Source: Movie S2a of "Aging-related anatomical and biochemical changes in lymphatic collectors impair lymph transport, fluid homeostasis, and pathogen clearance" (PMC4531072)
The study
The authors compare lymphatic collectors, the vessels that carry lymph to the lymph nodes, in adult and aged rats and mice, looking at their structure, proteins, contraction, permeability and handling of injected microbes.

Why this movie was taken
It is the 4-month-old (younger) mouse example; other movies show 22-month-old mice. Living, anaesthetised C57BL/6J mice received GFP-expressing Staphylococcus aureus (1 × 10^8 CFU) and the fluorescent tracer TRITC-dextran in the hind footpad just before surgery; fat over the collector in the leg was dissected away. Intravital two-photon time-lapse, one z position through the centre of the vessel, one panel. GFP (green) reports bacteria; TRITC-dextran is the lymphatic tracer. The microscope could also detect second-harmonic signal from collagen; the paper does not give this movie's colour key, so whether red is tracer, collagen or both is unsure. Printed clock 0 to 28.1 s, 112 frames, about 0.25 s apart. Scale bar 11 µm.

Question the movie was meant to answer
Where are the bacteria relative to the collector, and how, if at all, do they move over time?

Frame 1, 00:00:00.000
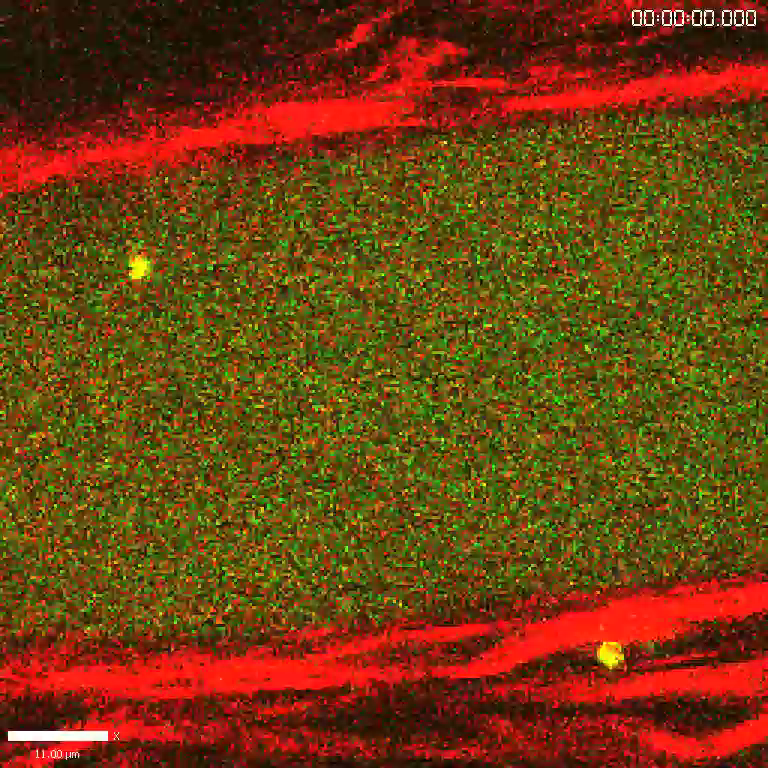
A lymphatic collector carries lymph from the hind foot toward the draining node. Endothelium lines it, contractile muscle cells pump the lymph, one-way valves limit backflow, and a collagen-rich outer coat supports the wall. *Staphylococcus aureus* injected in the footpad can enter the initial lymphatics and be carried here; these cocci have no flagella, so rapid travel within the lumen would have to come from lymph flow. The experiment asks whether the younger animal's collector keeps bacteria inside during transport or lets some cross the wall.

In this optical section the collector is open, with a lumen about 50 µm across. Diffuse, grainy signal fills it, consistent with tracer-bearing lymph, though some of the grain is detector noise. The strong, streaky bands along both sides probably mark collagen in and around the wall, since they are fibrous and brighter than the lumen, but tracer could contribute.

Two compact GFP-positive bodies are visible. One lies in the lumen, roughly 10 µm from the nearer wall; the other sits among the fibres outside the main band of the opposite wall. Each spans 2–3 µm, larger than a single coccus of about 1 µm, so they may be small clusters or blurred single cells. Both also give signal in the second channel, so autofluorescent host material remains possible. The outer body could have escaped the collector or reached the tissue another way; one frame cannot show its route or any flow.

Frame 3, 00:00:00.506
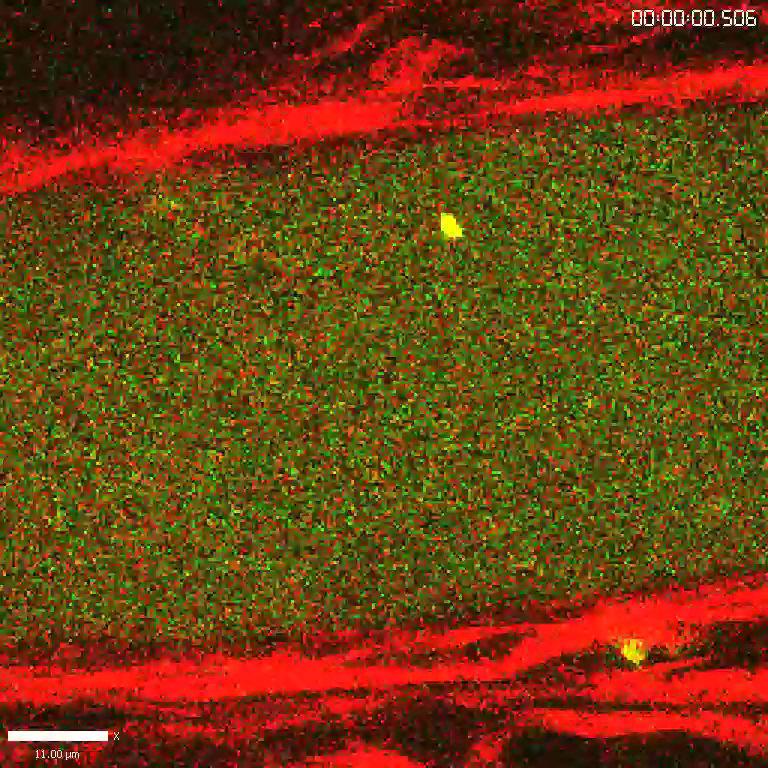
Lymph flow is carrying the GFP-positive body along the collector. Assuming it is the same body in each frame, it advances about 17 µm in each quarter second, or roughly 70 µm/s. Its path runs parallel to the wall and stays about 10 µm inside it. Brownian motion would move a micrometre-sized particle less than about 1 µm in this time, so this supports passive transport by lymph. The body's new slant fits movement during the scan and need not be a change of shape. The lumen does not visibly narrow, so pumping in another segment or a pressure difference along the vessel probably drives the flow. Which end leads to the node is not shown.

The outer GFP-positive body stays put at first, then shifts about 2.5 µm. Nearby fibres shift similarly and partly change focus, so this is probably tissue movement. The body seems held in the outer tissue, sheltered from the lymph stream, and neither body is seen crossing the wall.

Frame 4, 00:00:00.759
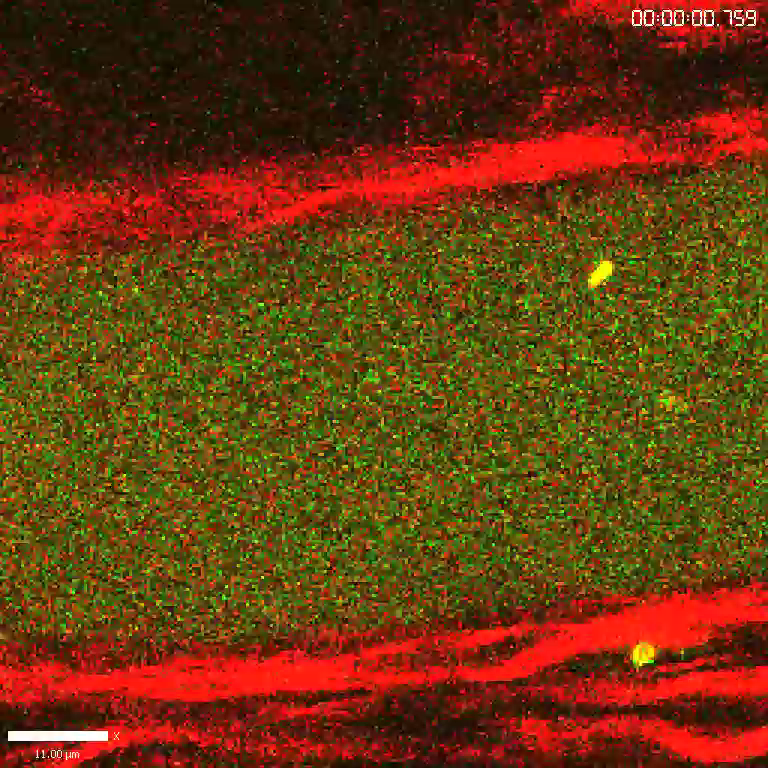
The tissue around the collector is being jolted as a block, which makes the lumen look 5-8 µm narrower although the vessel has probably not constricted. One wall moves toward the lumen and also slides more than 10 µm along the vessel, bringing different collagen-like fibres into view, while the opposite wall is displaced about 3 µm along the vessel and hardly across it. The fibres beyond that opposite wall had already begun to slide in the same direction at the end of the previous frame. Because each image is scanned from one wall to the other, a jolt of a few tenths of a second would catch the two walls at different moments and look one-sided. Circular muscle contraction should instead draw both walls inward, without sliding them along the vessel. Breathing is the likeliest cause, and prompt recovery would support it.

The lymph-borne GFP-positive body again lies 17 µm further on, but part of that distance may be tissue movement, so its speed is not secure here. It is deflected across the vessel yet stays about 11 µm from the moved wall, so wall and lymph have shifted together and the bacterium has not migrated. A second, faint body shows briefly in mid-lumen. The outer body moves only about 1 µm and remains among its fibres, with no wall crossing seen.

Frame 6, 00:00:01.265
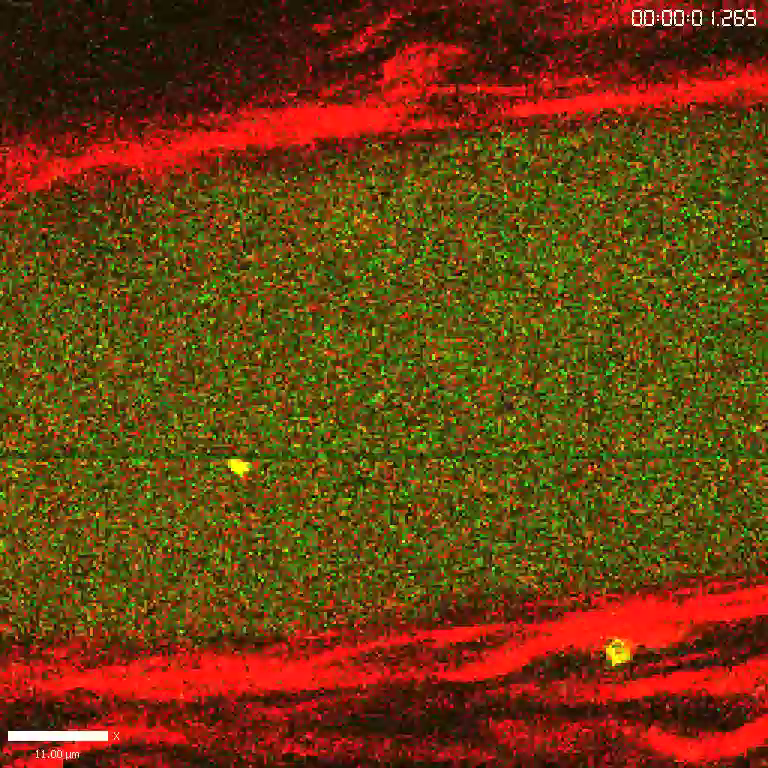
The collector's lumen returns to about 55 µm within a quarter of a second and then holds that width, as the displaced tissue slides back. Such a prompt return, with fibre bundles moving along the vessel as well as across it, favours breathing or another tissue movement over a muscle contraction.

Lymph keeps flowing, perhaps a little slower during the jolt. Over the half second that spans it, the first GFP-positive body covers about 27 µm, against 34 µm in the half second before, near 54 rather than 70 µm/s. It stays 10-11 µm inside the wall and is then gone, as expected once it passes beyond the imaged segment. The moving tissue may have briefly checked the stream, or the body may have been carried into a slightly different depth.

Another GFP-positive body appears deeper in the lumen, about 19 µm from the opposite wall. It is probably a new arrival, since the first would have to reverse and jump nearly 60 µm. It came either from upstream, at over 100 µm/s, as faster flow near the centre might allow, or from another depth.

The outer body shifts back about 2.5 µm with its surrounding fibres, then stays put, so it still seems held in tissue.

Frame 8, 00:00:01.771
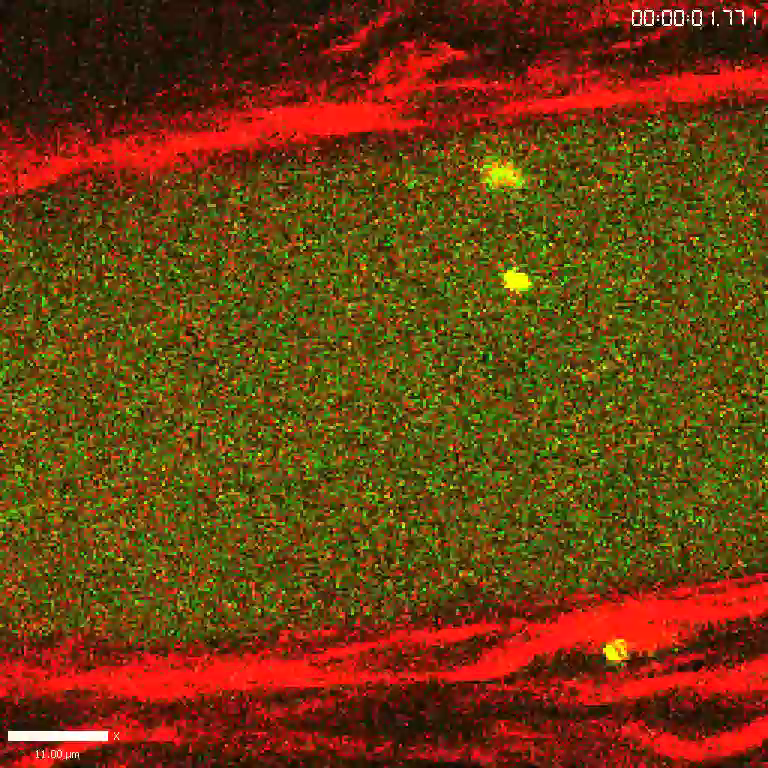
Lymph is flowing faster near the middle of the collector than near its wall, and GFP-positive bodies reveal this by their different speeds. The body that had just appeared about 19 µm from the wall advances about 31 µm in a quarter second, near 120 µm/s, then leaves the imaged segment. That pace supports its arrival from upstream, as suggested earlier.

Two more bodies come into view: matching each to its nearest downstream counterpart, the one about 18 µm from the opposite wall travels near 115 µm/s, while one only 6 µm from that wall travels about 35 µm/s. With the earlier body's 70 µm/s at 10 µm, this roughly fits laminar flow, in which friction slows lymph at the endothelium. Both start faint and then brighten, probably as they drift into the section or the focus shifts.

The lumen keeps its width, so no local contraction is evident. The outer body stays among its fibres, and none crosses the wall.

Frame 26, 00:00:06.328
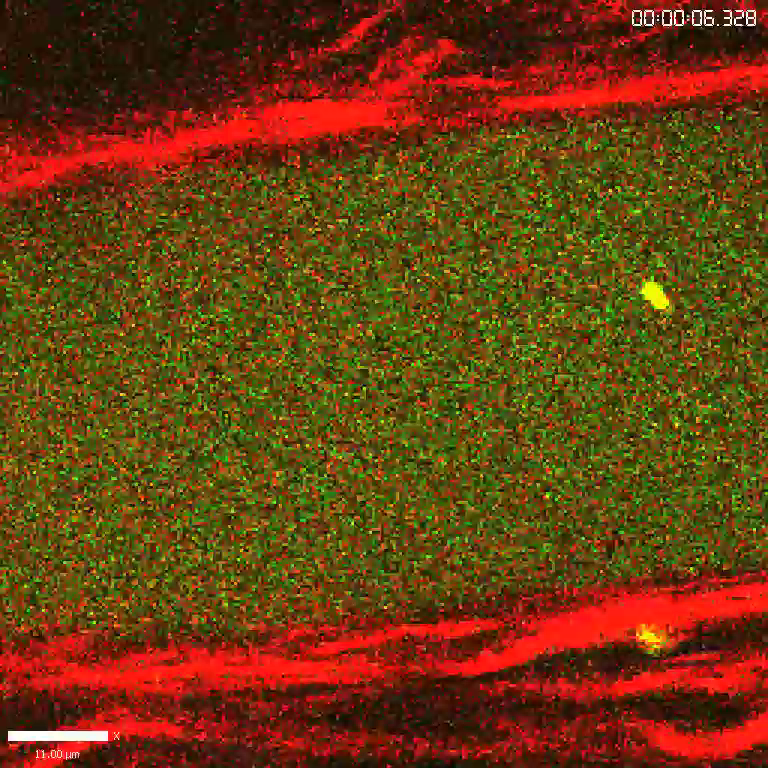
The collector keeps carrying GFP-positive bodies through its lumen at an unchanged width of about 55 µm, so no sustained contraction has developed. The near-wall body brightens to about 4 µm across, holds a steady 32 µm/s and leaves at about 2.5 s. It is larger than the other bodies so far, so it may be a clump of cocci or a loaded host cell. Later, a small body only about 4 µm inside the endothelium drifts at roughly 27 µm/s, while one about 20 µm from the same wall advances 32 µm in a quarter second, near 125 µm/s. Both fit the laminar profile seen earlier, with flow in the same direction.

The tissue jolt recurs at about 2.7 and 4.6 s, each time reversing within a few tenths of a second. The first carries the opposite wall and the outer body some 10 µm along the vessel, and the second displaces the first wall strongly again. Both sides therefore take part, and the regular 1.9 s spacing strengthens the case for breathing over pumping.

The outer body is dimmer and lies about 4 µm further along the vessel, although nearby fibres have moved only about 0.5 µm net, so "held" was too firm. Part of the advance comes across the 4.6 s jolt, after which it does not slide fully back. It is probably loosely lodged and nudged by tissue motion or changing focus; host-cell crawling would usually be slower. No wall crossing is visible.

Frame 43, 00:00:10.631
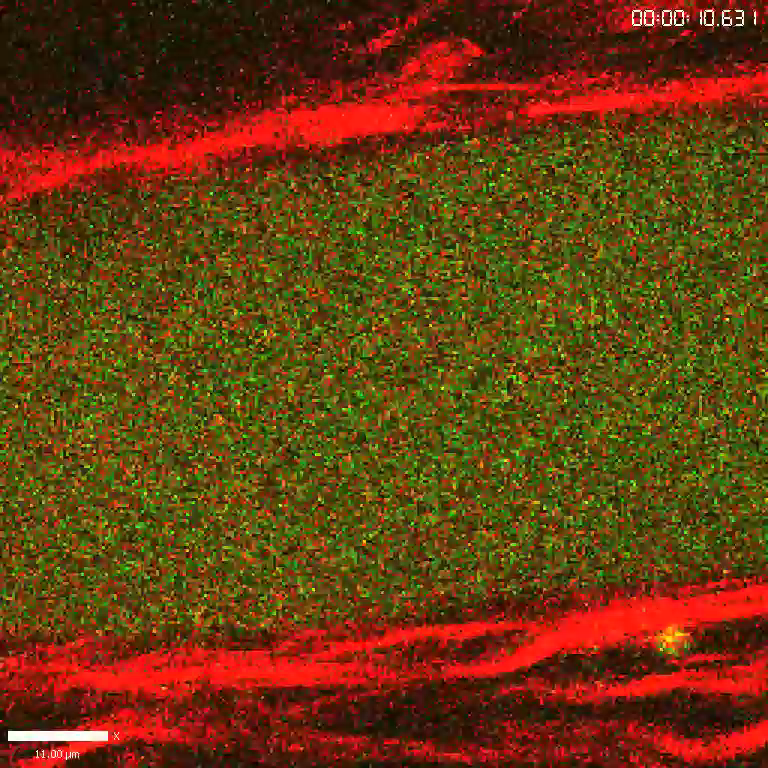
The collector is still moving GFP-positive bodies by bulk lymph flow, with no sustained contraction: its lumen remains about 55 µm wide. During the interval, one track about 17 µm inside the wall runs near 96 µm/s and one probable track nearer mid-lumen at about 120 µm/s, while another, about 8 µm inside the wall, moves near 60 µm/s in the same direction, so the laminar profile persists. A bright body, cut off by the end of the segment, is leaving at 10.4 s. The imaged lumen is now empty of bodies, which need not mean clearance. One near-wall body appeared only during the brief tissue shift at 10.4 s and vanished as the tissue settled, probably because it lay at another depth.

The jolts come at about 6.7, 8.6 and 10.5 s, keeping the 1.9 s rhythm, and displace fibres on both sides of the vessel in the same direction. Breathing explains that better than pumping.

The outer body slides about 8 µm along the vessel with its fibres at 10.5 s, then returns with them. Since 6.3 s it has gained about 2 µm, against 0.5-1 µm for the fibres, nearly all across the 6.7 s jolt; the later two left it where it was. It seems to have slipped once and caught again, so it is lodged rather than firmly anchored. No wall crossing is visible.

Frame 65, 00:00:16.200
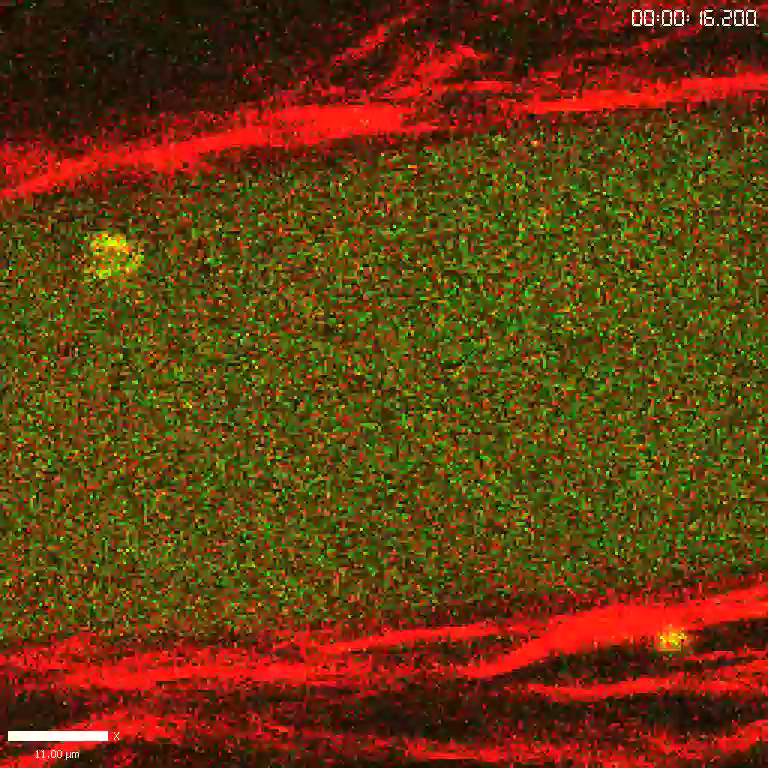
The collector is still carrying GFP-positive bodies within its lumen, now including larger ones. A small one about 5 µm inside the wall drifts past at 12.2-12.7 s, near 24 µm/s. The imaged lumen then looks empty until 15.4 s, before a compact body 4-5 µm across enters at 15.7 s, and a body of similar size lies downstream at 15.9 s. A fainter, patchier one about 6 µm across lies roughly 10 µm inside the wall now. Most earlier bodies spanned 2-3 µm, so these are probably clumps of cocci or host phagocytes carrying bacteria and tracer, since signal occurs in both channels; blur adds to the apparent size.

The first two sightings could be one body moving downstream about 27 µm, but the tissue was sliding the same way, so its true speed is lower and not secure. The patchy body lies upstream of the second sighting, so it is probably a separate arrival rather than evidence of backflow. A smaller near-wall body shows only during the 15.9 s shift, probably exposed by a depth change.

Tissue jolts at about 12.4, 14.2 and 16.0 s keep the 1.9 s rhythm. Each recovers within a few tenths of a second to the same lumen width, with no sustained contraction. The outer body slides about 6-7 µm during the last one, then sits where it was at 10.6 s, so it has not slipped further. None crosses the wall.

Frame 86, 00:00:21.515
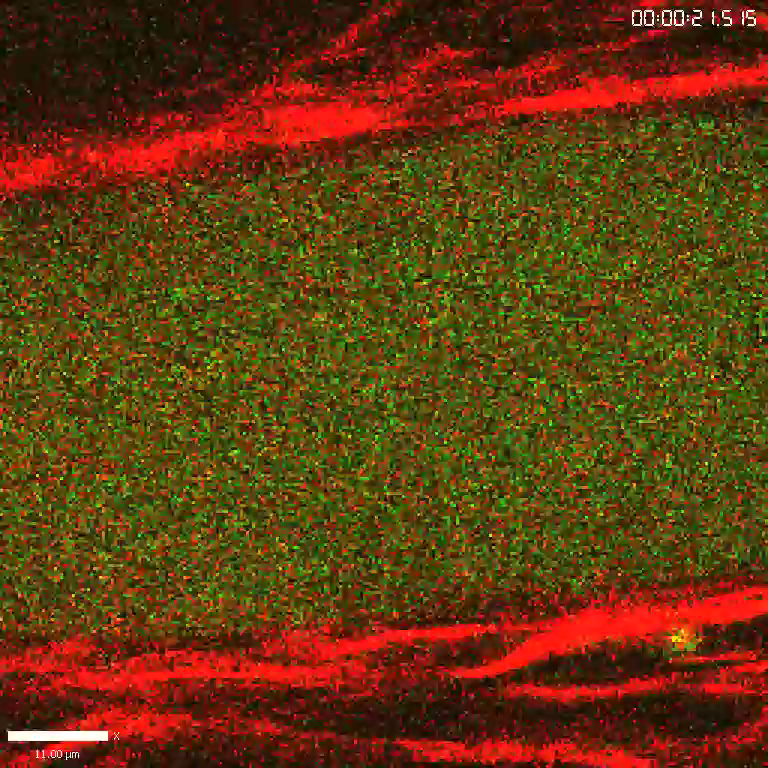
The collector is carrying a run of GFP-positive bodies, and several give the clear tracks missing at 16.2 s. From 16.7 to 17.5 s one about 11 µm inside the wall moves at a steady 69 µm/s, matching the first body of the movie at the same depth, so lymph flow has hardly changed. Beside it, a small body 4-5 µm inside the wall takes from 17.0 to 18.7 s to cross the field, near 30 µm/s. At 18.7-19.5 s a very bright body, 4-5 µm across and 8-9 µm inside the wall, travels near 57 µm/s. All three fit friction slowing lymph at the endothelium. The large body's size fits a clump of cocci or a loaded phagocyte, and it is gone by 20.3 s. The imaged lumen then stays empty for over a second, so bodies arrive sporadically.

Tissue jolts at about 17.9 and 19.8 s have now recurred every 1.9 s without a miss, consistent with slow breathing under deep anaesthesia. Both the large body and the near-wall one cover only about four fifths of the expected distance over the half second around a jolt, as the first body did at 0.8 s. Each breath may briefly slow the lymph. The lumen again recovers to about 55 µm, without sustained contraction.

The outer body sits about 1 µm further along while nearby fibres lie less than 1 µm the other way, so it has slipped again, mostly across the 17.9 s jolt. No wall crossing is visible.

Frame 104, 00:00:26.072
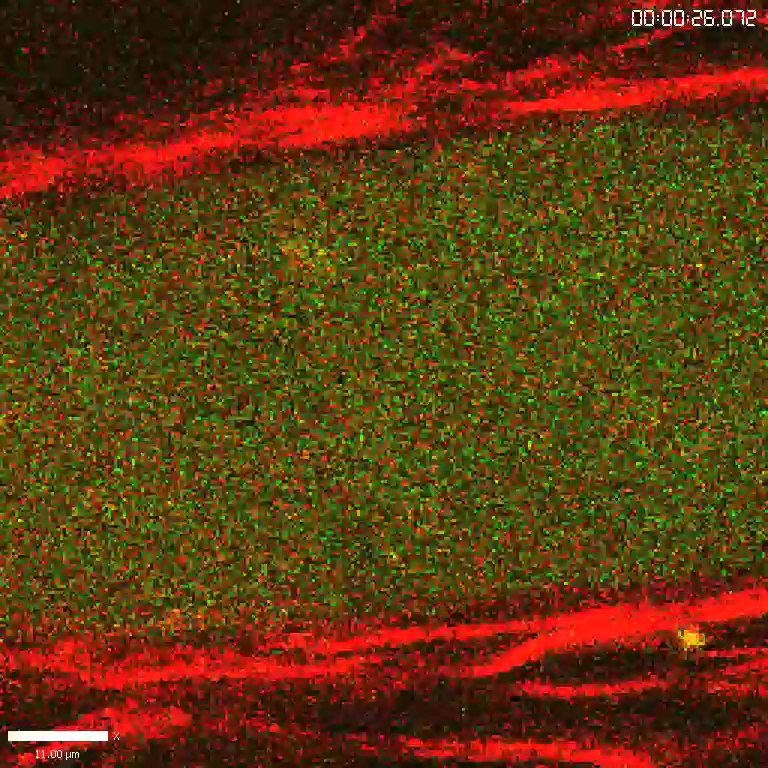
The collector is delivering GFP-positive bodies in bursts: after its imaged lumen looks empty for about three seconds, from 21.5 to 24.6 s, at least three pass within about a second. One about 14 µm inside the wall advances 22-23 µm per quarter second, near 90 µm/s, fitting between the earlier near-wall and mid-lumen speeds. A second, near mid-lumen, is also close to 90 µm/s, slower than expected there; it may lie above or below the vessel's axis, or flow may have eased slightly. A larger, patchy body about 11 µm inside the wall now moves near 60 µm/s. It covered less ground during the tissue jolt just before, as other bodies have. Clumped entry upstream or pulsed lymph delivery could produce such bursts.

The jolts continue at about 22.0, 23.8 and 25.8 s. At 25.8 s one wall moves outward and slides along the vessel, the same direction in which the opposite wall has moved inward at other jolts. The tissue is therefore displaced as a block, not constricted, and it recovers within a quarter second to the same lumen width.

The outer body sits about 1 µm further along, while the fibres have moved 0-1 µm in that direction. This step could be partly shared with the tissue, but it does not undo the earlier slippage. No body visibly crosses the wall.

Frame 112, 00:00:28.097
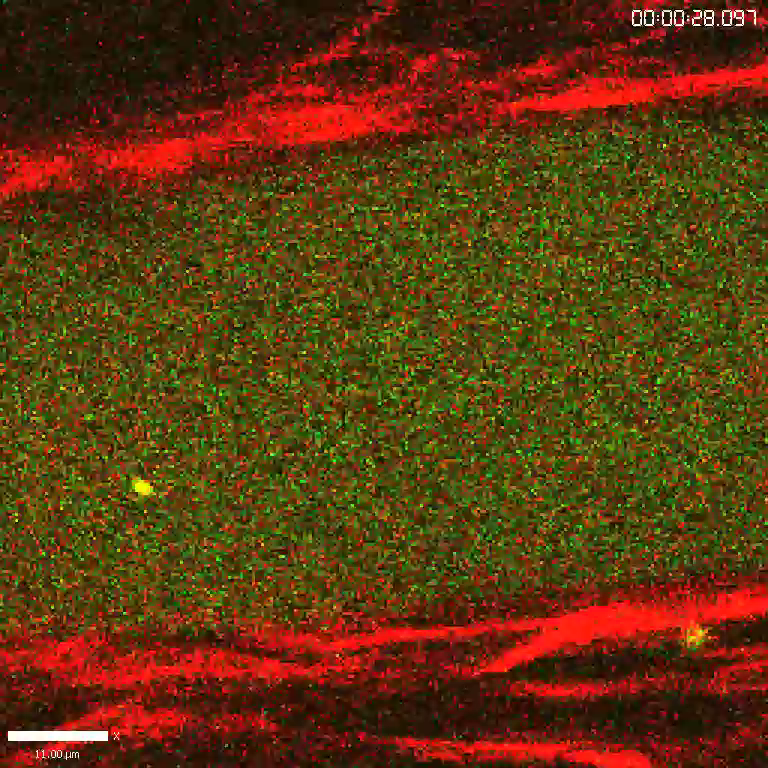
Lymph is still delivering bodies sporadically at the movie's end. The large patchy body cannot be followed beyond 26.1 s. At 60 µm/s it should still have been in the segment a quarter second later, so it probably left the optical section. The lumen then looks empty until one compact GFP-positive body, about 2 µm across, appears roughly 16 µm inside the wall. A single sighting gives no speed, but its sudden arrival fits delivery by lymph flow or from another depth.

In the frame that starts at 27.3 s, one wall's fibres rearrange and the outer body disappears. In the next, the opposite wall has moved inward and the outer body reappears, still displaced. By 27.8 s all have settled, with the lumen still near 55 µm. The two walls are caught in turn by one brief jolt, again on the 1.9 s breathing rhythm. The outer body ends about 0.5 µm further along than at 26.1 s while nearby fibres end within about 0.4 µm of where they were, so it remains lodged but not rigidly fixed.

Over 28 s, this younger collector carries bodies along its lumen without visible wall crossing or sustained contraction. One plane cannot exclude leakage elsewhere, and the outer body's origin remains unknown.

